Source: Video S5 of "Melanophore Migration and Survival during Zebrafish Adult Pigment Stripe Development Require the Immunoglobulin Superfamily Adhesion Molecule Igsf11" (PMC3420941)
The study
The authors study how the adult pigment pattern of zebrafish forms during the larval-to-adult transformation, comparing wild-type fish with seurat, a mutant with an abnormal adult pattern. They film pigment cells and their precursors in living fish, in culture and in explanted trunks.

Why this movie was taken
It is the wild-type overview for the explant experiments, the reference for matching mutant movies. A larva of 7.0 mm standardized standard length carrying Tg(mitfa:GFP) was decapitated and its trunk cultured on a transwell membrane at 28.5°C. GFP (white on grey) is driven by the mitfa promoter and marks presumptive melanophore precursors and other pigment-lineage cells. Single panel, inverted epifluorescence; each frame merges 10–15 planes 4 µm apart. The methods give 30 min intervals for 18–26 h, but the file has 73 frames, so the exact interval and duration here are uncertain. No clock, scale bar or orientation label is visible; the dark shapes are not labelled (the paper describes melanophores as black cells).

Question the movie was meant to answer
How do mitfa:GFP+ cells behave over time in a wild-type trunk?

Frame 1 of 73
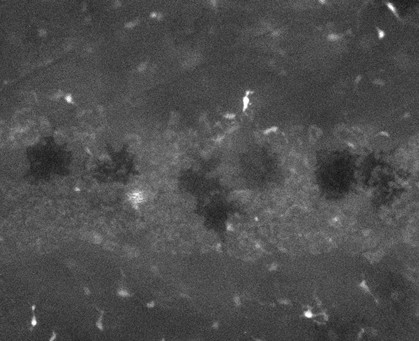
The adult pigment pattern of this trunk is still being assembled from scattered precursors. In zebrafish at this larval-to-adult stage, work elsewhere shows that neural crest-derived precursors persist along peripheral nerves and ganglia, then reach the hypodermis under the skin, where they divide, migrate and differentiate. Mitfa is the transcription factor that commits cells to the melanophore fate, so mitfa:GFP reports presumptive melanophore precursors along with other pigment-lineage cells. The explant keeps these cells in their native tissue, and the movie asks how they move, change shape and survive in a wild-type trunk, as the reference for seurat.

At the start, GFP+ cells are sparse and mostly separate from one another. Several on either side of the central band are spindle-shaped or carry one or more thin processes, a form typical of unpigmented, potentially motile precursors, though one frame cannot show movement. Their brightness varies, which may reflect reporter level or depth. The large, ragged-edged dark patches along the band are probably melanophores whose melanin blocks the light; their lobed outlines suggest at least partly dispersed melanosomes. They may be early larval lateral-stripe cells. The band's diffuse, mottled signal could be weak GFP in other pigment cells, or autofluorescence or reflection.

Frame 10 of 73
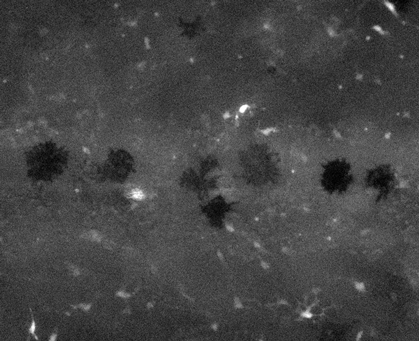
One precursor is already migrating while most others only remodel their protrusions. A small mitfa:GFP+ cell on the dorsal flank (the paper's own detail view of this trunk gives the orientation) moves ventrally toward the band by about two-thirds of a melanophore's width, alternating between round and elongated. The others seem to be probing the tissue. The brightest cell, at the dorsal edge of the band, rounds up, elongates again, then bends and sends out a fine process while its body shifts only slightly; a multipolar cell on the ventral flank keeps its place as its branches lengthen and rearrange, and a nearby cell withdraws its long process. Another dorsal flank cell breaks into bright beads by frame 3 and is almost gone by frame 5, while signal right beside it persists. Loss of focus is therefore unlikely and death is the best reading, though the reporter does not test for it.

The band melanophores look darker, but only some clearly shrink: the densest loses about a third of its shaded area by frame 3, and the lowest follows more slowly. That speed fits melanosomes being carried inward along microtubules better than melanin loss, although sharper focus contributes. On the dorsal flank, a barely detectable patch condenses into a small dark spot, then spreads into a star. This is probably melanosome aggregation and redispersal in an existing melanophore; new pigmentation is possible but would be fast.

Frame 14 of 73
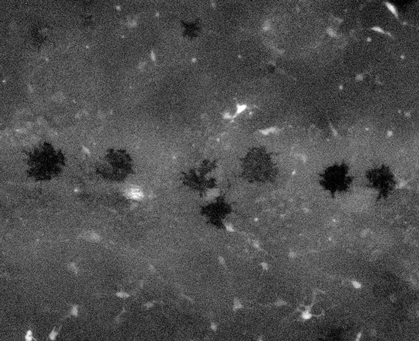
Most precursors keep rebuilding their protrusions in place, while the dorsal flank migrator keeps travelling. That small mitfa:GFP+ cell advances toward the band by about one body length, compacting and then elongating along its path. The brightest cell straightens from a bent form into a spindle, then becomes angular with a new fine process, but its body barely shifts and stays joined to, or touching, a dimmer body beside it. A cell at the same edge of the band lengthens from an oval into a thin spindle pointing away from the band, and a far flank cell draws in its long process and becomes compact. Actin and microtubule turnover probably drives these changes. Rounding can precede division, but no daughters are visible.

The melanophores also stay in place. Several in the band, including the palest, cover roughly a tenth to a quarter less area by the end, when their outlines are sharp, so focus alone does not explain the compaction; melanosome aggregation probably continues. Two faint dark patches appear on the dorsal flank far from the band. One darkens clearly as well as becoming sharper, so new melanin is a real possibility, alongside pigment dispersal or focus.

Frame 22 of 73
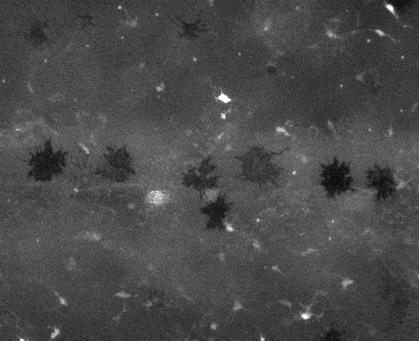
Precursor travel is now clear in two cells, and they go in opposite directions. The small mitfa:GFP+ dorsal flank cell continues steadily toward the band, covering almost a melanophore's width while repeatedly changing shape. The brightest cell goes the other way: it extends branched processes away from the band, its body follows, and it then compacts. Because the melanophores stay put, tissue drift cannot explain this. Protrusion, adhesion and rear contraction probably drive it. The dimmer body stays behind and separates, perhaps a neighbour losing contact, a shed fragment or a daughter; no division figure is visible.

A rounded, speckled cell glides along the band by about its own diameter. Its granules could belong to a reflecting or autofluorescent pigment cell or to a macrophage.

Melanophores become spikier, and the star-shaped cell spreads into thin arms, consistent with melanosome dispersal into a few processes, although their covered area does not grow. The faint flank patches persist, become branched and, in one case, keep darkening, making a passing focus shift unlikely; new melanin fits best.

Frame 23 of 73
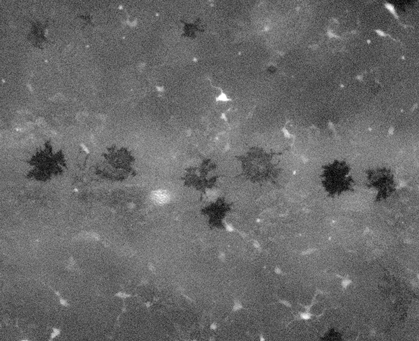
The precursors mainly extend and reorganise processes over this interval, with little net travel. The brightest mitfa:GFP+ cell replaces several short processes with one long, wavy one pointing away from the band, while its body stays put. This looks like repolarisation after its advance. The dimmer body it left behind now has fine processes of its own, so it is more likely a living cell than a shed fragment. At the same edge, another cell swings its long axis and sends a process into the band between melanophores.

Melanophores seem to lose many of their spikes, and the star-shaped cell outside the band seems to draw in its pigmented arms, but the whole image is suddenly much brighter and hazier here. Thin pigmented arms would be the first thing such haze hides, so this frame gives no secure evidence of melanosome aggregation. The pigment-covered area of most band melanophores changes by less than about a tenth. The speckled cell creeps slightly farther along the band.

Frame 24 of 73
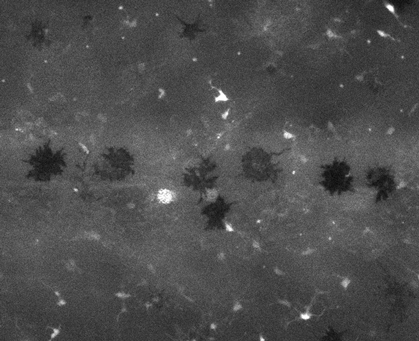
Several precursors retract and round up after extending. At the band edge, the mitfa:GFP+ cell that had sent a process between melanophores draws it in and becomes a compact oval. The dimmer body near the brightest cell also loses most of its fine processes. The brightest cell's long process becomes shorter and thicker at its base, perhaps as cytoplasm enters it, but its body barely advances. These protrusions therefore look exploratory, probably withdrawn when adhesion does not hold, although the thinnest could be lost to focus.

The melanophores show no sustained aggregation: the star-shaped cell and several others show their pointed arms again as soon as the haze of the previous frame clears. The pale melanophore has a shorter fringe but keeps one long arm, which could be local melanosome transport. The speckled cell creeps farther along the band, its granules now sharply resolved.

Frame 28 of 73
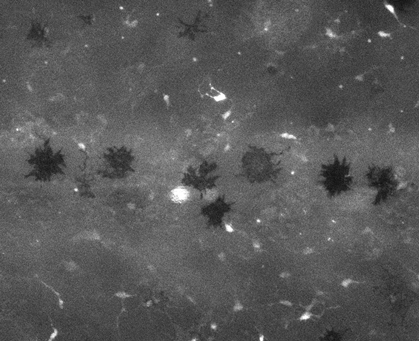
The speckled cell now migrates persistently, while most precursors still change shape more than position. Its glide along the band is steady, close to its own diameter, and brings it to the edge of a melanophore that stays put, so the cell itself is moving. Its granules merge into a broader, brighter mass, perhaps through spreading or focus; a macrophage or pigment cell remains possible.

Among mitfa:GFP+ cells, the brightest replaces its thick process with several thin, curved branches, yet its body barely shifts, consistent with renewed probing. The compact oval cell at the band edge stretches parallel to the band, so its rounding did not lead to a visible division. The small dorsal flank cell slows and becomes teardrop-shaped, with its thin process leading toward the band, and a ventral flank cell extends a long process obliquely toward the band as well.

The star-shaped melanophore again spreads branched arms while a pale one in the band becomes more compact, so melanosome transport probably differs between cells. A faint arm between two melanophores darkens, through pigment dispersal, new melanin or focus.

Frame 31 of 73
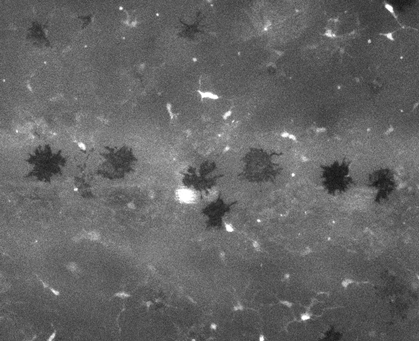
Several precursors now turn probing into movement by pulling their bodies into an established process. The small mitfa:GFP+ dorsal flank cell lengthens its leading process toward the band, its body follows, and the tip forks. The brightest cell holds its body still at first, then loses most of its branches and slides into a surviving one, travelling roughly parallel to the band. On the ventral flank, a cell shortens its long process as its body advances along it toward the band. Selective adhesion with actomyosin contraction probably drives this sequence.

Others remodel in place. An oval flank cell becomes angular and extends toward a neighbour's process, though contact is uncertain. A band-edge cell becomes two-lobed, without proof of division.

The speckled cell slows beside the melanophore, advancing only a fraction of its diameter. The star-shaped melanophore loses some pigmented arms. The faint dark arm between two band melanophores looks broken but persists along the same branching path, so a thinly pigmented melanophore, perhaps a new one, probably lies there.

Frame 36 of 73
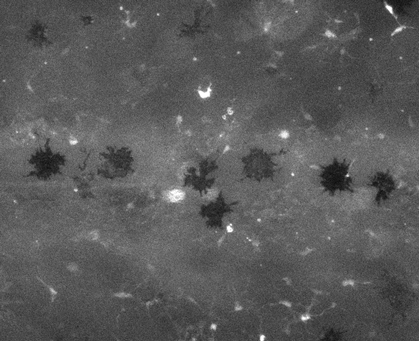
Several mitfa:GFP+ cells contract, and one is breaking up. The dimmer neighbour of the brightest cell is an intact oval at first, then sheds a bead and resolves into two small, unequal, ring-like bodies. Apoptotic blebbing fits this better than division, although this reporter does not test for death. Any such loss is part of the wild-type baseline for precursor survival. The cell touching the lower melanophore rounds up with a small bleb but keeps its GFP signal; the nearby specks lie mainly at its fainter neighbour.

Other cells round without breaking up. The brightest shortens from a spindle into a cup with two horns pointing away from the band, and the two-lobed band-edge cell becomes a single sphere, so it had not divided. The small dorsal flank cell first rounds, then regrows a process toward the band as its body moves closer, repeating its extend-and-contract cycle.

The speckled cell stops at the melanophore's edge, then turns back along the band the way it came, fastest at the end. Melanophores stay put; the star-shaped one spreads its arms briefly, then loses some again, and several in the band are now clearly smaller in pigment-covered area than at the start.

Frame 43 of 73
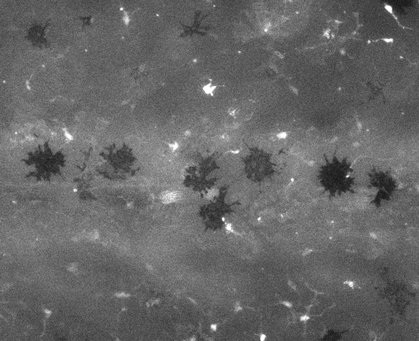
Precursor migration is now clearer, and it still has no shared direction. The small mitfa:GFP+ cell from the dorsal flank reaches the band: it stretches, carries its body in among the melanophores and shortens, travelling most of a melanophore's width. It has now crossed more than three melanophore widths of flank since the start. A ventral flank cell moves away from the band and compacts. Far from the band, one of two touching precursors withdraws and turns as the other keeps extending a process; contact repulsion could explain this, though one encounter cannot show it.

The brightest cell's neighbour does not recover: its ring-like pieces collapse into one dim, irregular cluster with about half the earlier GFP signal, which fits continued breakdown. The cell beside the lower melanophore, in contrast, elongates and brightens, then shows a separate bead and a fine process at the end, so it is still intact or only starting to fragment.

The brightest cell swaps its horns for short projections and barely moves. The speckled cell stalls and flattens. Melanophores hold position, but most in the band begin to cover more area again, consistent with slow melanosome dispersal.

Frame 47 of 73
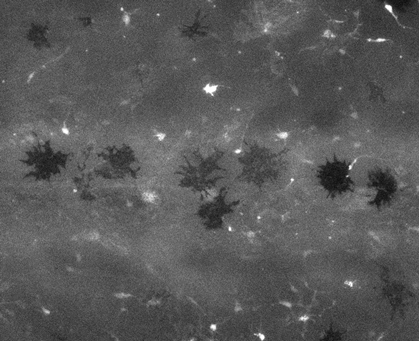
Two mitfa:GFP+ cells are being lost. The brightest cell's broken neighbour fades to two specks by the end. The elongated cell at the lower melanophore breaks into a beaded streak, then shrinks to a spot with a dim patch and specks nearby. Apoptosis with removal of the debris fits both, although dying cells and phagocytes are not labelled.

Other precursors remain individually motile. The cell that had migrated in from the dorsal flank stretches, slides back along the band edge and becomes angular; a far-flank cell sends out a long, beaded process, while another withdraws its process. Beside the densest melanophore, GFP brightens within an existing process, perhaps as cytoplasm enters it. The brightest cell barely moves.

Neighbouring melanophores disperse their melanosomes while holding position. One spreads finer arms gradually; the pale melanophore beside it abruptly becomes wider, paler and more branched about three-quarters through, then stays that way. The same melanin carried outward over a larger area would explain this, though focus may contribute to the sudden step. The densest changes little over this interval, so the timing differs between cells.

The speckled cell rounds and resumes its glide back along the band.

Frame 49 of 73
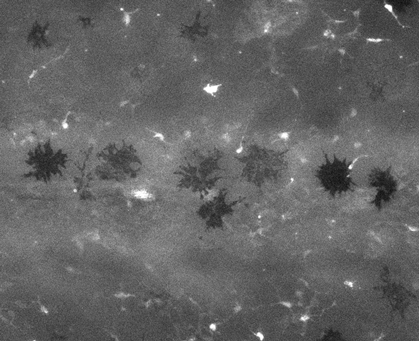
Band-edge precursors are gathering cytoplasm into single processes, and in one the body follows. A small mitfa:GFP+ cell that began between melanophores thickens its process away from the band, and its rounded body shifts that way. The cell that had migrated in from the dorsal flank changes from angular to crescent-shaped with a long, fine process, without advancing. The brightest cell's thin process fills into a knobbed arm, then is mostly withdrawn into a broad, blunt shape. Protrusion alone therefore does not commit a cell to move; adhesion at the tip probably decides.

The last specks of the brightest cell's broken neighbour disappear, and the spot at the lower melanophore persists, then vanishes, leaving only a dim wisp nearby. Cells close to both stay visible, which strengthens the case for death and clearance, though loss of focus is still possible for the second.

The speckled cell first barely moves, then glides along the band while flattening lengthwise and brightening. One melanophore becomes paler and more open, with a clear gap inside its pigment, while the densest stays compact but spikier, so melanosomes are not arranged in step in every cell.

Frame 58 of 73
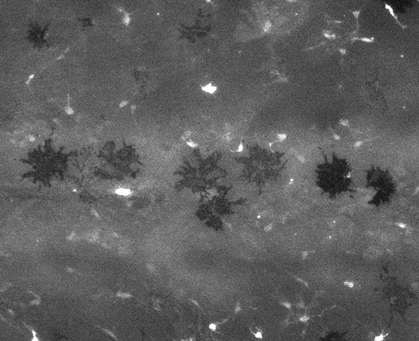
Two band-edge precursors now migrate, in different directions. The mitfa:GFP+ crescent cell turns into a short spindle and slides along the band for well over half a melanophore's width, reaching the edge of a melanophore and a dimmer GFP+ body, where it compacts. It leaves on the side opposite its long process, so that process was probably its rear rather than its leading edge. The small cell that left the band bends as its body moves into its process, then extends a thin, straight one the same way, dorsally. Contraction behind an anchored front would explain this extend-and-follow cycle.

The brightest cell withdraws its projections and stays put. At the outer edge of the densest melanophore, the GFP+ process shrinks to small spots, through retraction, fragmentation or focus.

A faint flank melanophore briefly collapses from a star into a tiny, very dark disc, then re-extends as a short-armed and then a long-armed star. Melanosomes aggregating fully and redispersing would look exactly like this. The band melanophores spread more slowly, and even the densest covers more area by the end as its spikes fill in, so here they share a trend toward dispersal. The speckled cell advances quickly, then creeps as its granules merge into a smooth, bright body.

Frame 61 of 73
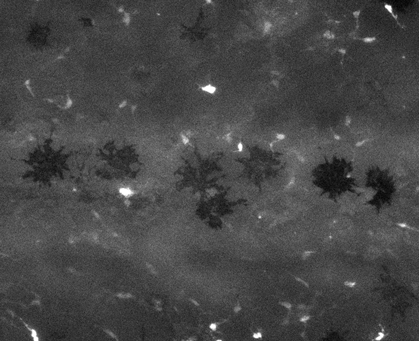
Repolarisation now outweighs travel: precursors withdraw one process and commit to another. The small mitfa:GFP+ cell outside the band shows the order best. It sprouts a curved side process while its straight one persists, its body advances about one cell-width away from the band, and the straight process then disappears, leaving the new one roughly parallel to the band. Competition between fronts for actin assembly and adhesion could explain this turn.

The former crescent cell backs away from its melanophore and merges in outline with the dimmer GFP+ body, whether by contact or overlap, so its arrival there was not settlement. A band-edge neighbour resorbs its hooked process and rounds up. A multipolar flank cell loses its thin branches and compacts, though the dimming image may hide some.

At the outer edge of the densest melanophore, the remnant of the earlier GFP+ process stays a small spot, while on its other side a separate GFP+ spot stretches into a slender body. The melanophore itself broadens slightly, consistent with melanosome dispersal. The speckled cell shortens and barely advances; the dim lobe beside it may be its own protrusion or a neighbour.

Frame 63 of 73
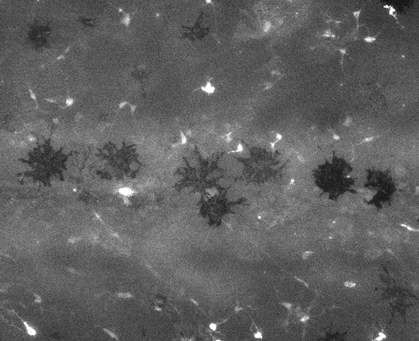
Precursors are sending out new processes again, partly reversing the earlier withdrawal, but few bodies travel. A flank mitfa:GFP+ cell lengthens first, then moves about one body length toward the band into its existing process. The band-edge cell between two pale melanophores stays put while it extends a fine process along the band, and the brightest cell becomes angular with a new spike. Two flank neighbours now appear joined by an arched process, which could be contact-based sensing or simply overlap. The sharper, brighter image reveals thin processes, so not all are necessarily new.

The slender GFP+ body between the last pale melanophore and the densest one rounds back into a bright spot, so it is changing shape rather than clearly breaking up. On the densest melanophore's outer side, a thin GFP+ process comes into view above the older spot. A far-flank cell abruptly becomes knobbed yet keeps its process, fitting either blebbing or branching.

Melanophores hold position. Several reveal finer arms, through melanosome dispersal or better focus. The speckled cell remains stalled.

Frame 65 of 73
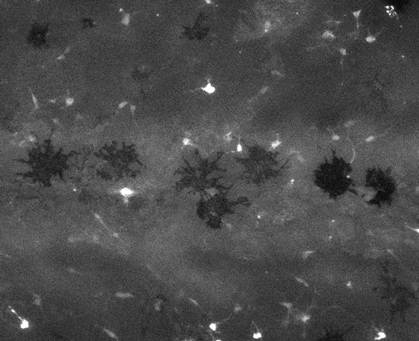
Cell death is now more convincing in this wild-type trunk. The far-flank mitfa:GFP+ cell that had become knobbed loses its process and breaks into a cluster of separate bright spots, mostly in the last step, so blebbing fits my earlier observation better than branching. Another flank cell, already granular, shrinks over the interval to one small spot. Apoptosis probably explains the first; for the second, focus remains possible, and neither is tested by this reporter.

Other precursors keep repolarising. The band-edge cell between the two pale melanophores keeps its fine process along the band, which gets fainter, while it sprouts a second pointing away from it. Its neighbours on either side round up or compact, and one then sends a process toward a melanophore. A far-flank cell pulls its body into its process, which ends in a bright tip.

A curved GFP+ process reaching the densest melanophore becomes clearer. The melanophore below the pale one gains a gap in its pigment, through melanosome movement or an overlying GFP+ process.

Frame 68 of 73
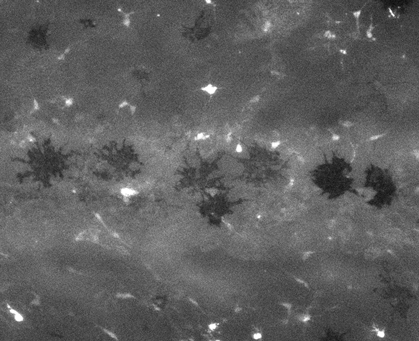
The band-edge precursors are trading one process for another, and one converts this into rapid migration. The rounded mitfa:GFP+ cell that had reached toward a melanophore, the same one that came in from the dorsal flank, stretches, loses that process and slides along the band by more than its own body width, mostly in the middle step. Its neighbour between the two pale melanophores gradually drops its process along the band and keeps the one pointing away, without travelling. The brightest cell sends a beaded process toward the band, then mostly withdraws it, while the far-flank cell continues drawing its body into its process.

The far-flank cluster of beads shrinks to one short, thick streak with a few specks, keeping less than half of its GFP signal and growing no new process. The small flank remnant fades out over the same interval. Both fit dying cells being cleared, although a phagocyte carrying debris, or a surviving part of the first cell, remains possible. A GFP+ spot between the last pale melanophore and the densest one also lengthens slightly again, favouring rounding over fragmentation.

The melanophore below the pale one fills its gap and becomes more compact, consistent with melanosome redistribution. The speckled cell barely moves.

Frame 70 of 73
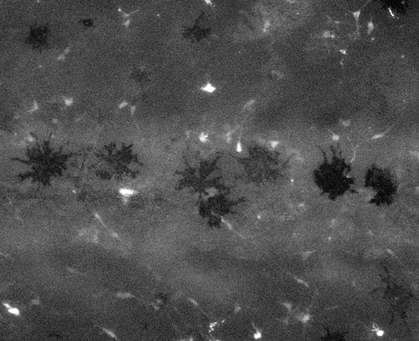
Several precursors switch from travel back to anchoring and probing. The band-edge mitfa:GFP+ cell that had just slid along the band contracts into a compact, knobbed body and nearly stops, so its migration came as a burst. Of the two flank neighbours joined by an arched process, one sends a long, fine process toward the band, mainly in the first step, and keeps it; their link becomes less distinct, consistent with transient contact. A cell above the densest melanophores extends a process away from the band. The far-flank cell keeps pulling its body into its process and advances slightly.

Another bright far-flank cell, round and stationary for most of the movie, becomes notched and then breaks into a chain of small spots, losing part of its GFP signal. Apoptotic fragmentation is the most likely reading, though only loss of the pieces would settle it. The GFP+ spot beside the densest melanophore shrinks again, making its fate unclear.

The densest melanophore regains long spikes without moving, consistent with local melanosome dispersal, though a sharper image may contribute. The speckled cell remains stalled.

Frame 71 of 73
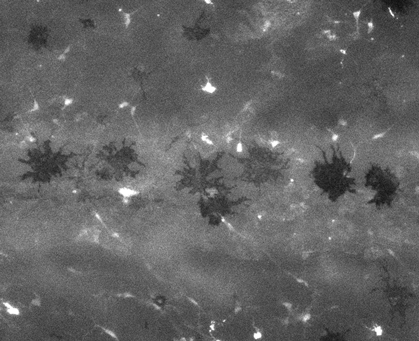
The band-edge mitfa:GFP+ cell that had just stopped is already repolarising: its compact, knobbed body stretches into an oblique, two-lobed shape with only a slight shift, so its pause looks like a rest between bursts of movement. The brightest cell stays anchored while sending a short, sharp spike away from the band. The flank cell that extended a fine process toward the band keeps it, but its body does not follow.

The far-flank chain of GFP+ spots persists as separate pieces and keeps dimming even though the image as a whole is brighter, which favours fragmentation and the start of clearance. Another far-flank cell keeps a compact body with a separate spot beside it, so spots alone do not identify dying cells.

Melanophores hold position. One in the band shortens its longest arms, while a faint flank melanophore shows a thin arm toward the band and a small dark flank patch becomes ring-like. Local melanosome transport could explain these differences, but the sharper, brighter image may contribute. The speckled cell remains stalled.

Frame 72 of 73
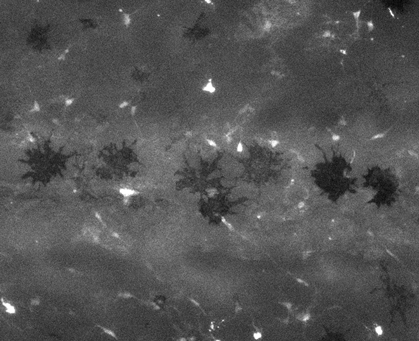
The band-edge mitfa:GFP+ precursor that had stretched into two lobes now draws itself together into one smooth, short spindle. Its body shifts by about half its length along the band, so the repolarisation yields a small step, not another burst. Elsewhere retraction dominates: the brightest cell pulls back most of its new spike without moving, a spiky far-flank cell becomes smooth and compact, and the curved process at the densest melanophore shortens. The image is softer outside the band, so the thinner fine processes there may be partly defocused.

The far-flank chain of GFP+ spots scatters into smaller, more separate specks. This strengthens the case for fragmentation of a dying cell, although a phagocyte carrying debris would look similar.

Melanophores hold position. The faint flank melanophore's arm and the small patch's ring shape become less distinct, favouring focus over the melanosome transport I suggested. The speckled cell remains stalled.

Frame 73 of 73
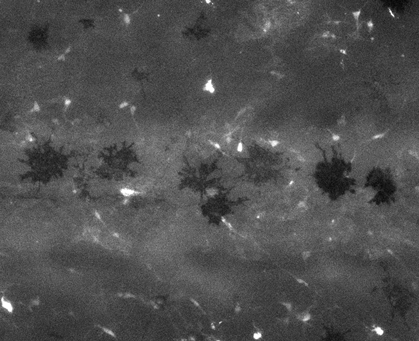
The wild-type precursors end the movie still motile and repolarising. The band-edge mitfa:GFP+ cell that had drawn into a short spindle stretches again and sends a fine process obliquely into the band between melanophores, with little body movement. A flank cell trades its process along the band for one pointing toward it, and the cell above the densest melanophore regrows fine processes. The brightest cell stays put. Across the movie, extension, selective retraction and bursts of travel, without a shared direction, make up the baseline for seurat.

The far-flank specks dwindle to one spot and a short streak while nearby cells stay bright, and little of the original GFP signal is left. This fits clearance of a dying cell, although focus remains possible.

The densest melanophore keeps its long spikes, while its outer neighbour becomes slightly more compact, consistent with melanosome aggregation in that cell. The faint flank melanophore's arm reappears, supporting focus as the cause of its earlier loss. The speckled cell sharpens one end along the band but barely advances.

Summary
The adult pigment pattern is built from unpigmented precursors moving among pigmented cells that stay put. Mitfa:GFP+ cells repeatedly extend processes, keep some and withdraw others, and sometimes pull their bodies along a surviving one; actin assembly, selective adhesion and actomyosin contraction probably drive this. One cell travels from the first frames: it crosses more than three melanophore widths of dorsal flank, reaches the band at about frame 42, then moves to and fro along its edge until frame 73. Another stays between melanophores until about frame 27, then moves dorsally out of the band until about frame 61. Most others stay close to where they began.

Band melanophores hold position, but all seven become more compact to a low point, mostly around frames 32–38, and then spread again. Several faint flank patches darken into branched, melanophore-like cells. A speckled cell glides along the band, reverses after about frame 32 and stalls from about frame 58. About six GFP+ cells fragment or fade, from frame 3 to the end. Exact times cannot be given; 20 min intervals would make 24 h, within the stated 18–26 h, whereas 30 min would make 36 h. Earlier explant work from this system used either interval (PMC3098192).

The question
Wild-type mitfa:GFP+ cells remain motile and continually repolarise; most move little, and a few migrate far, in different directions. The movie answers this clearly for shape change and movement: frames 1–42 show one long migration, 58–61 a change of front, and 66–73 a burst, pause and repolarisation. It answers partly for fate. I saw no clear division and no precursor followed into a melanophore. Loss is best shown by the brightest cell's neighbour, which breaks up from frame 34 and is gone by frame 48, and by cells that fragment around frames 3, 43–49, 63–68 and 68–73; the pieces fade while neighbours persist. In similar explants, fragmentation and debris were read as precursor death (PMC3098192). No death marker is present, and a GFP+ body lies at the lower melanophore again by frame 73. The comparison with seurat needs counts from the matching mutant movies.

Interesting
1. All seven band melanophores contract and then respread over the movie, with individual timing on top: the pale one widens suddenly at frame 46, and a faint flank melanophore collapses to a dark disc at frame 50 and reopens by frame 52. A shared signal, such as culture conditions acting through cAMP, may set the slow trend while local control sets the rest. Moderately sure, because haze and focus also vary. A membrane marker, plus noradrenaline or forskolin, would separate transport from shape change.

2. New melanin probably appears on the flank. One dorsal patch is undetectable at frame 1, visible by frame 14 and darkens steadily to the end; another emerges after about frame 40. Melanophores first differentiate scattered over the flank at these stages (PMC3098192). Moderately sure: slow rise toward focus or dispersal could add to it. A dct or tyrosinase reporter, with GFP+ cells tracked backwards, would test it.

3. The speckled cell travels along the band, turns back near a melanophore and passes beyond its starting position (frames 1, 32, 58). It could be a macrophage or a pigment cell; xanthophores autofluoresce in the GFP channel and iridophores reflect light (PMC3098192). The reversal is certain; identity is not. An mpeg1 macrophage reporter and xanthophore or iridophore markers would identify it.

